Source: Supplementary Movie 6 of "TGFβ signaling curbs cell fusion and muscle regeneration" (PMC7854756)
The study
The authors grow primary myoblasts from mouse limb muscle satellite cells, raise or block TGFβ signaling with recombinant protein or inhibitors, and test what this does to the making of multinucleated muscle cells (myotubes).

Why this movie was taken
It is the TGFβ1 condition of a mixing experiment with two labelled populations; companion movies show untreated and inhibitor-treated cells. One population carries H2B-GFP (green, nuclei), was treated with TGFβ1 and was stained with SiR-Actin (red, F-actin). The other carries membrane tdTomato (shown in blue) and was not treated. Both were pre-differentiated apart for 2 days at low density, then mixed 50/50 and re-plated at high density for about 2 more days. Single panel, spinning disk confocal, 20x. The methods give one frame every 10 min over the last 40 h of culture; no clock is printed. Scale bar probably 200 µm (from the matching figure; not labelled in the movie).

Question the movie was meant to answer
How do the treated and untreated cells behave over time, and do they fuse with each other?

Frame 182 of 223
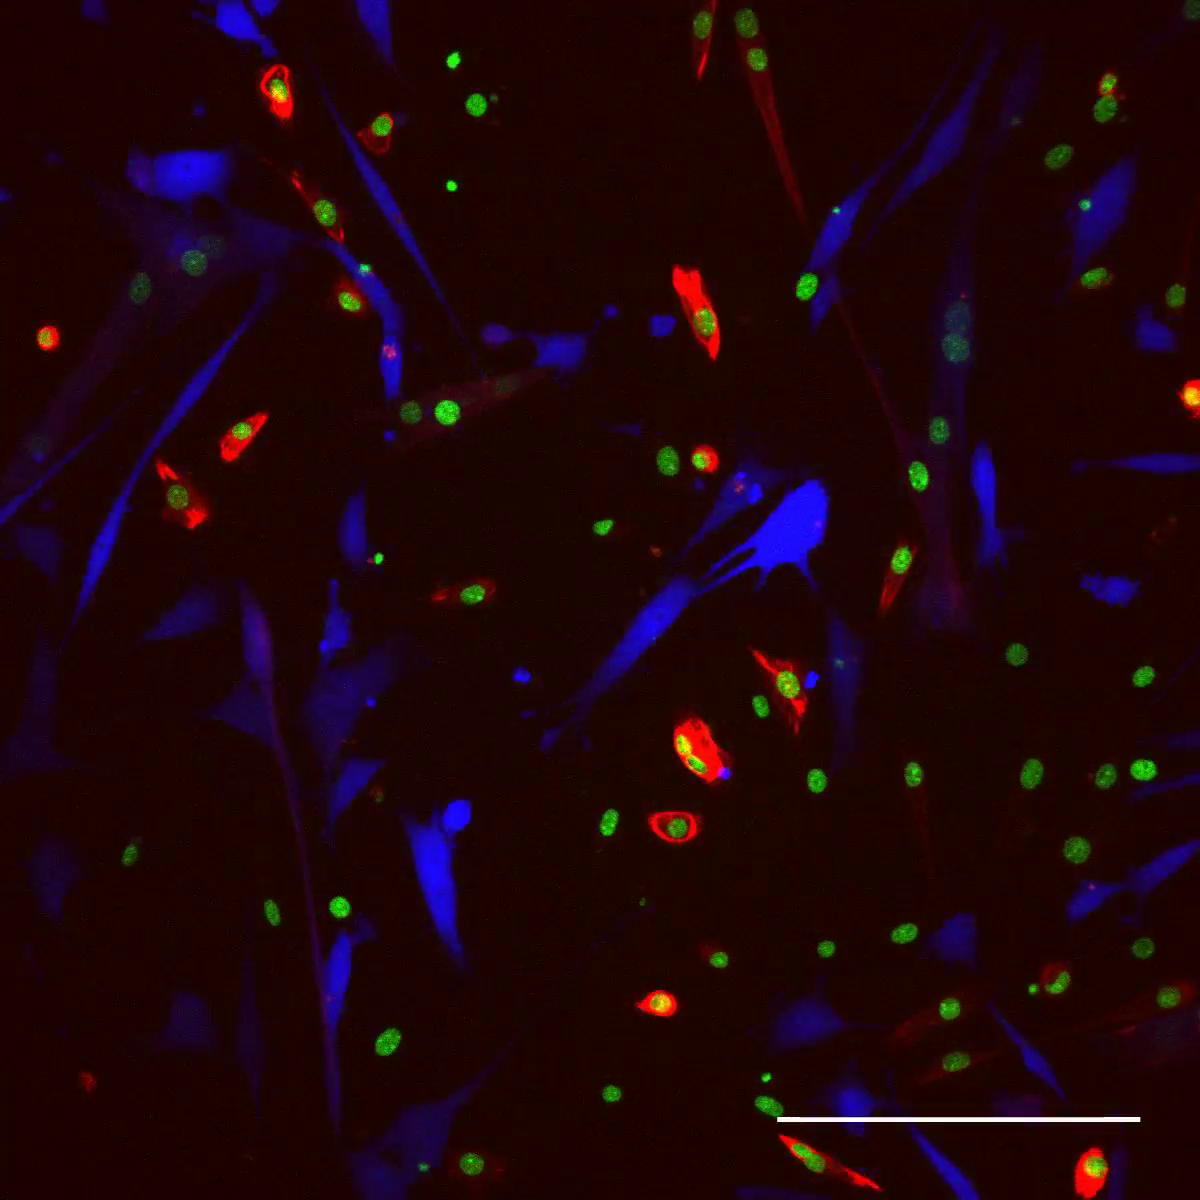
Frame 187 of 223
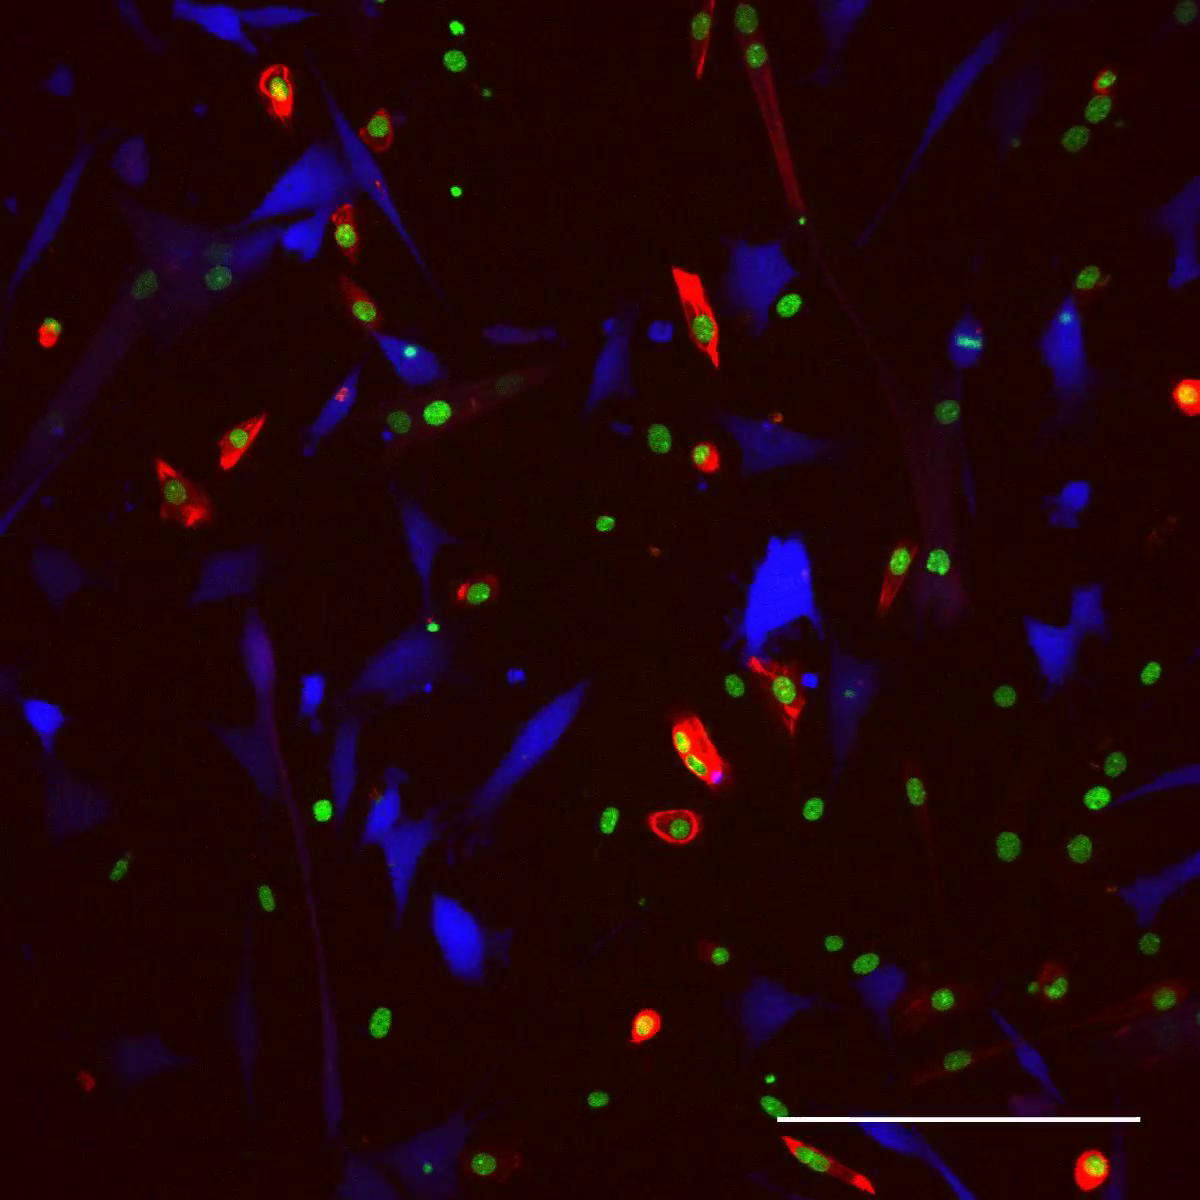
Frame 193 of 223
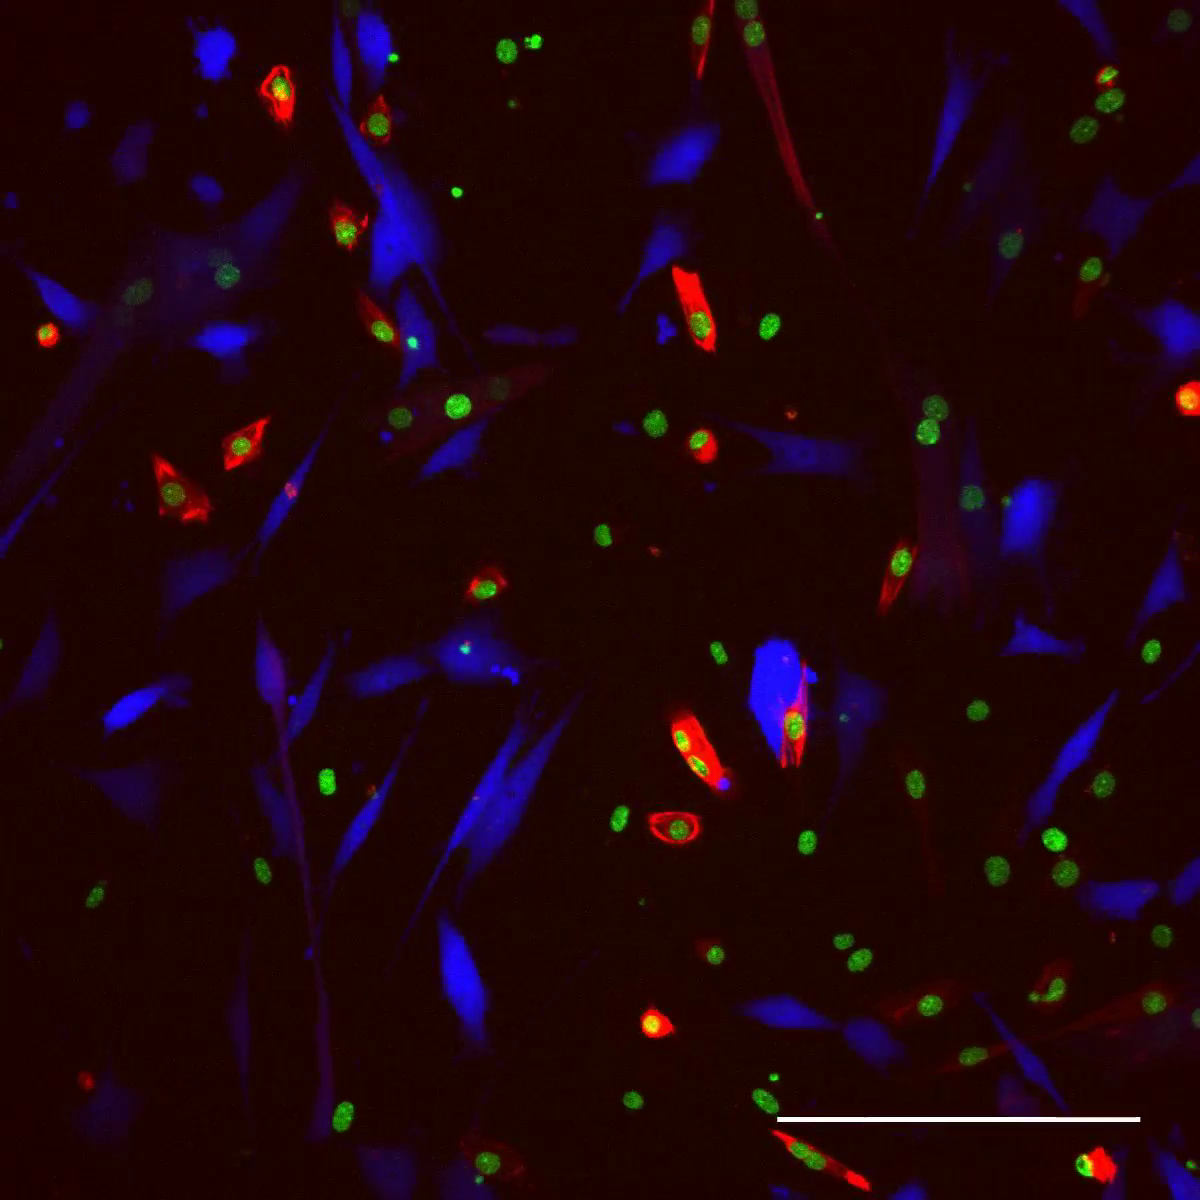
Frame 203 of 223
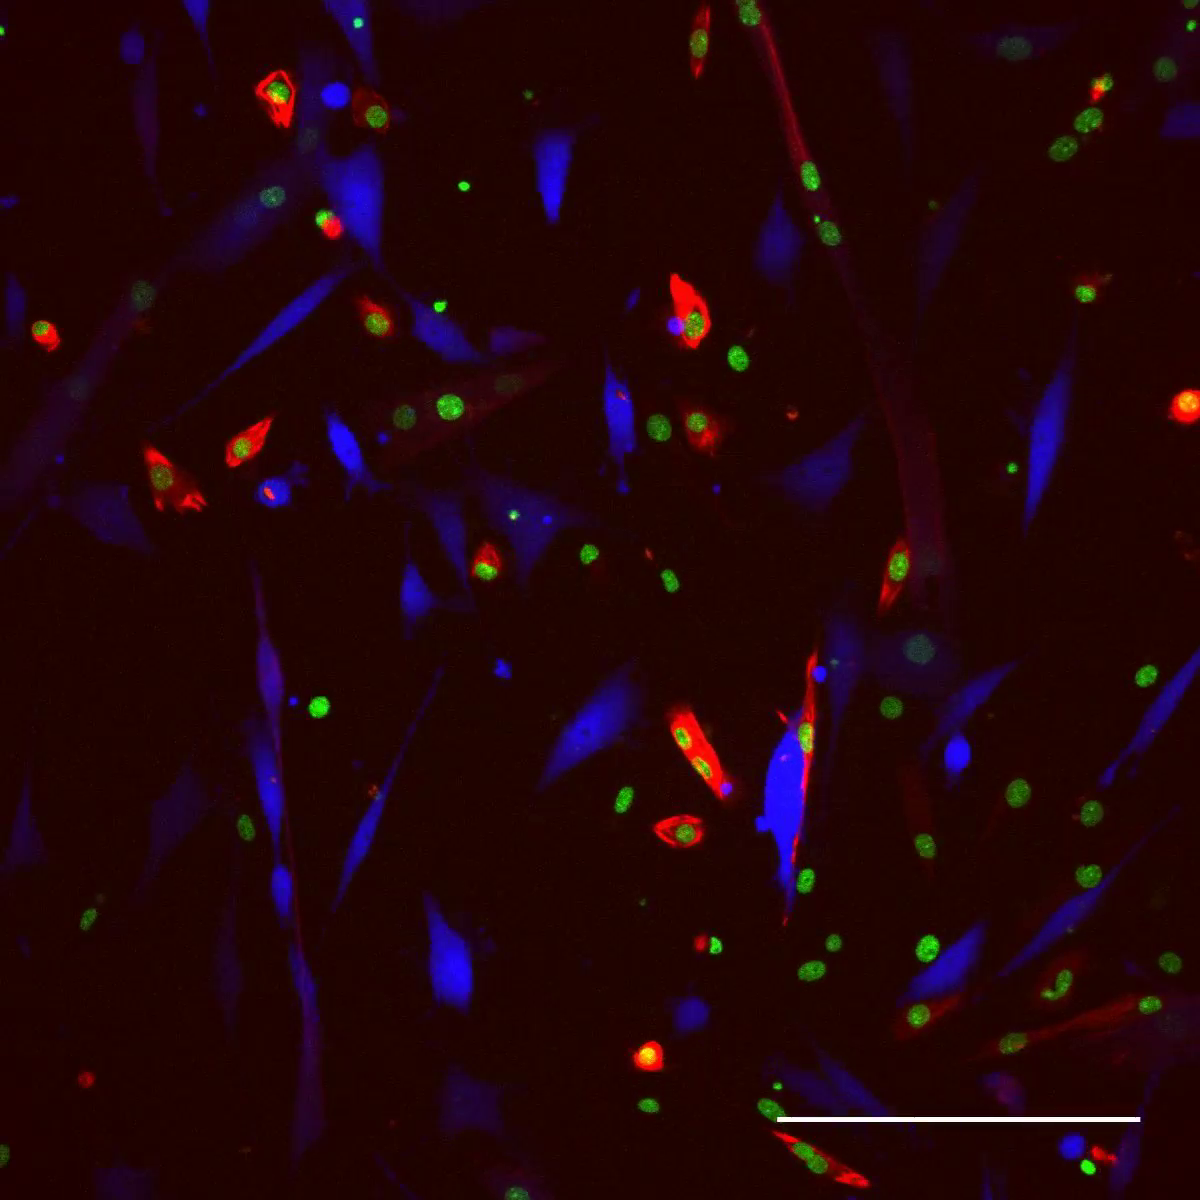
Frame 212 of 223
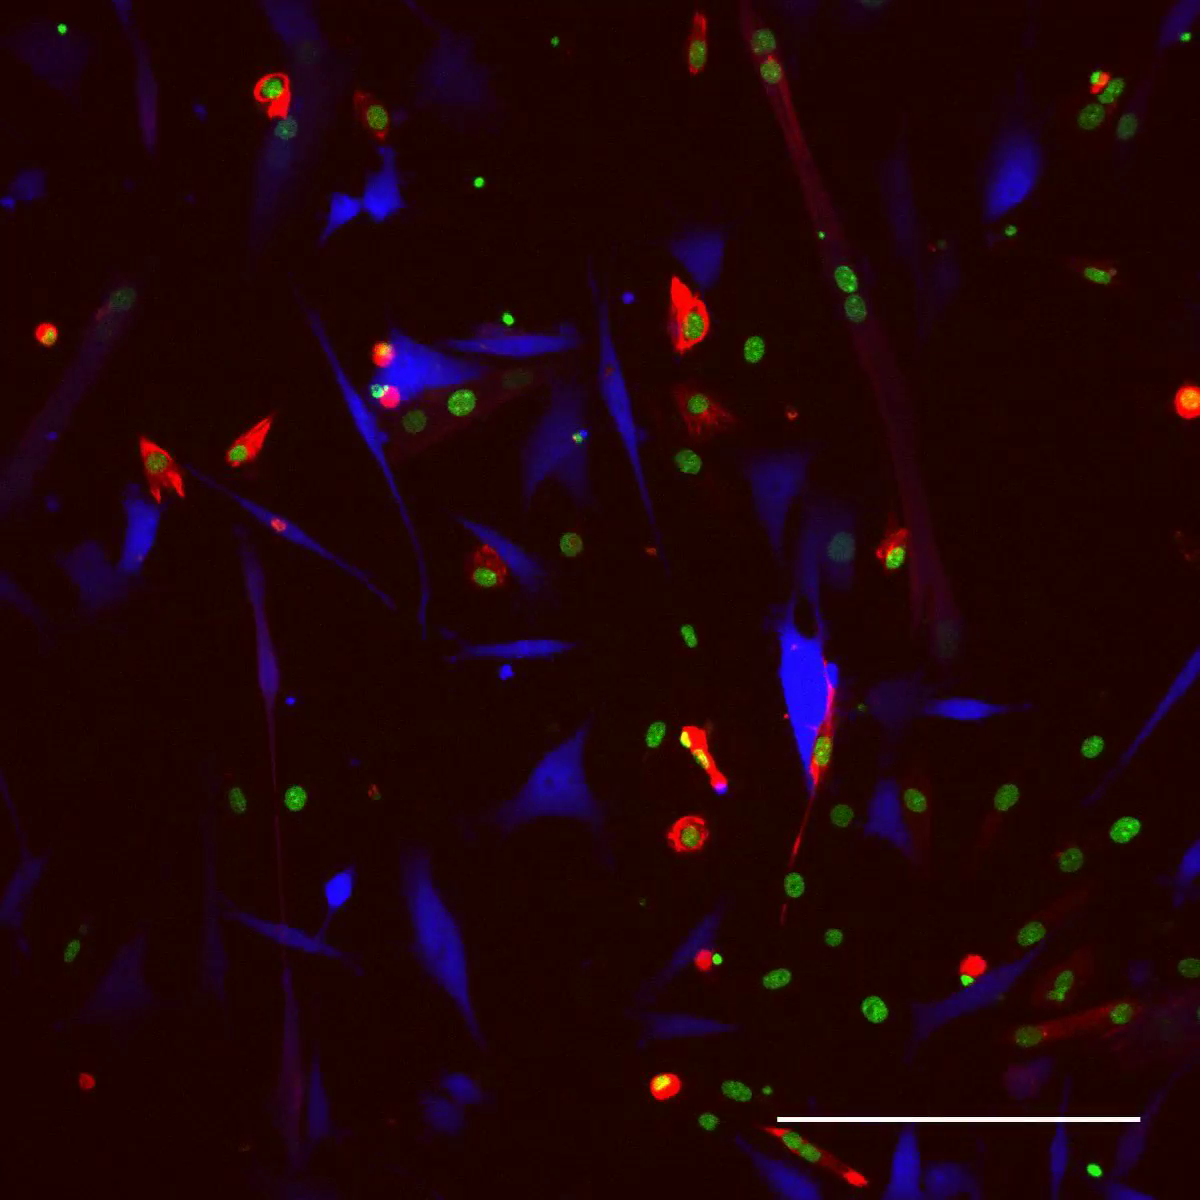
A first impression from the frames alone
A weak H2B-GFP nucleus emerges hours after fusion in the former untreated cell. Seen: no nuclear signal is detectable in this cell before it loses tdTomato, and a dim but distinct nucleus is present there by about frames 203-223. Known: nuclear proteins made in a syncytium can enter other nuclei. Inference: the untreated nucleus is importing H2B-GFP. Membrane label redistributes within one 10-min step while nuclear exchange takes hours, which would give two clocks for dating a fusion and would identify untreated nuclei that have no label of their own.

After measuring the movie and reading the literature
Unlabelled nucleus slowly lights up after cell fusion
In one filmed fusion between a muscle cell with green-tagged nuclei and one without, a faint green nucleus appears over several hours where the untagged cell had been, most simply because its nucleus took up green histone from the shared cytoplasm.

Muscle fibres form by fusion, so nuclei of different origin come to share one cytoplasm. Here treated cells carry a green histone and untreated cells only a membrane dye, so an untreated nucleus should be invisible. The reader saw a weak green nucleus where an untreated cell had been. It is real, in one of one event followed through fusion.

What cannot be tested comes first: untreated nuclei have no label of their own, only one focal plane is shown, and nothing blocked protein synthesis. Identity and mechanism are therefore inferred.

The untreated cell sits at one spot with no green nucleus. Between frames 173 and 174 its membrane label falls by about a third and blue spreads along the adjoining tube; the rest fades over one to two hours. Two to three hours after fusion a blob appears in place, climbs from about 5 to about 15 units against noise near 1, then stays flat at about 15% of a donor nucleus. Dye bleed-through adds about nothing. A bright neighbour 35 pixels away keeps the same sharpness and gets slightly dimmer during the rise, so field focus is not the cause. No travelling nucleus supplies the signal, although a local axial shift of this one nucleus cannot be ruled out.

Two other cells show a dim nucleus gaining on a bright neighbour: one here, from about a quarter to a half over twelve hours, and one in untreated control Movie 5, from about 0.2 to 0.3. Neither fusion was seen. Movie 7 has similar dim nuclei, not measured. In the first of these cells total green doubles without loss from the bright nucleus, favouring new histone over hand-over, but that cell later divides and may differ from a myotube.

Uptake of green histone by the untreated nucleus is the best explanation. The proposed pair of clocks rests on one event and is not established. The figures and supplements examined do not report it. Inference: dim nuclei counted late could be untreated ones and inflate counts of green nuclei in hybrid tubes. The nearest opened paper shows histone exchange in fungal heterokaryons, so this is a new instance of a known kind.

Less expected, that dividing cell condenses both nuclei together, forms one plate and yields two equally green single-nucleus daughters. It is one cell, fusion unseen; division after fusion is reviewed for other cell types.

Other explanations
1. A green treated nucleus moving on its own into focus: about 7%. For: diffuse at 193-199, sharper later; a local axial move of this one nucleus is not excluded by the neighbour control. Against: field focus is flat, the rise is slow, the level plateaus at about 15% of bright nuclei even when sharp at 218-223.
2. A weak nucleus migrating in from the tube or the dim hybrid next door: about 4%. For: dim-nucleus cells pass close. Against: the passing daughter stays separate and brighter in the same frames.
3. Blue bleed-through or glow from the donor nucleus: about 1%. Glow may contribute at 186-190 only.
4. Spread of H2B-GFP mRNA rather than protein: not separable; still import into the untreated nucleus.
5. For the second cell, failed cytokinesis rather than fusion: not excluded, because it enters at the frame edge at 103; sisters should be equally green, and these start near 0.25.

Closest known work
PMC6095493 (opened, passages) is the nearest opened: histone H1-GFP and H1-RFP exchange between nuclei of Aspergillus heterokaryons, with the same caution for nuclear tracking; it cites older transfer of linker histones into avian nuclei. Same: a tagged histone enters a nucleus that does not encode it. Left as new: a core histone (H2B), mouse myotube, one timed example.
PMC7084716 (opened, passages): review of heterokaryon-to-synkaryon transition, including bipolar division of fused cells into mononucleate daughters and double-positive mononucleate cells in tissue; nearest to the division in the second cell.
PMC7204059 (opened, passages): H2B-mCherry myonuclear reporter; returned passages do not discuss transfer.
PMC9772608 (abstract only): myonuclear replication, different question.
From memory, not tested: Ralston and Hall 1989 on a nuclear protein spreading to nearby myotube nuclei; not found by searches.

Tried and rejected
Bleed-through (rejected). Field focus or gain (rejected by a single tracked neighbour; the earlier multi-nucleus average changed members). Blue contrast of the nucleus as a focus control: too noisy. Tracing the dim nucleus to another cell: none found. Automated dim-nucleus counts: unused, because the green scale differs between movies and the run crashed in Movie 7. Second pair in Movie 5: tracker lost it before 208, no trend. Conserved-total transfer in the second cell: not supported in thresholded or fixed-aperture sums. Movie 5 background jumps, so only ratios were used. Against the reader: the membrane label does not fully redistribute in one step, and the nucleus is detectable earlier than 203.

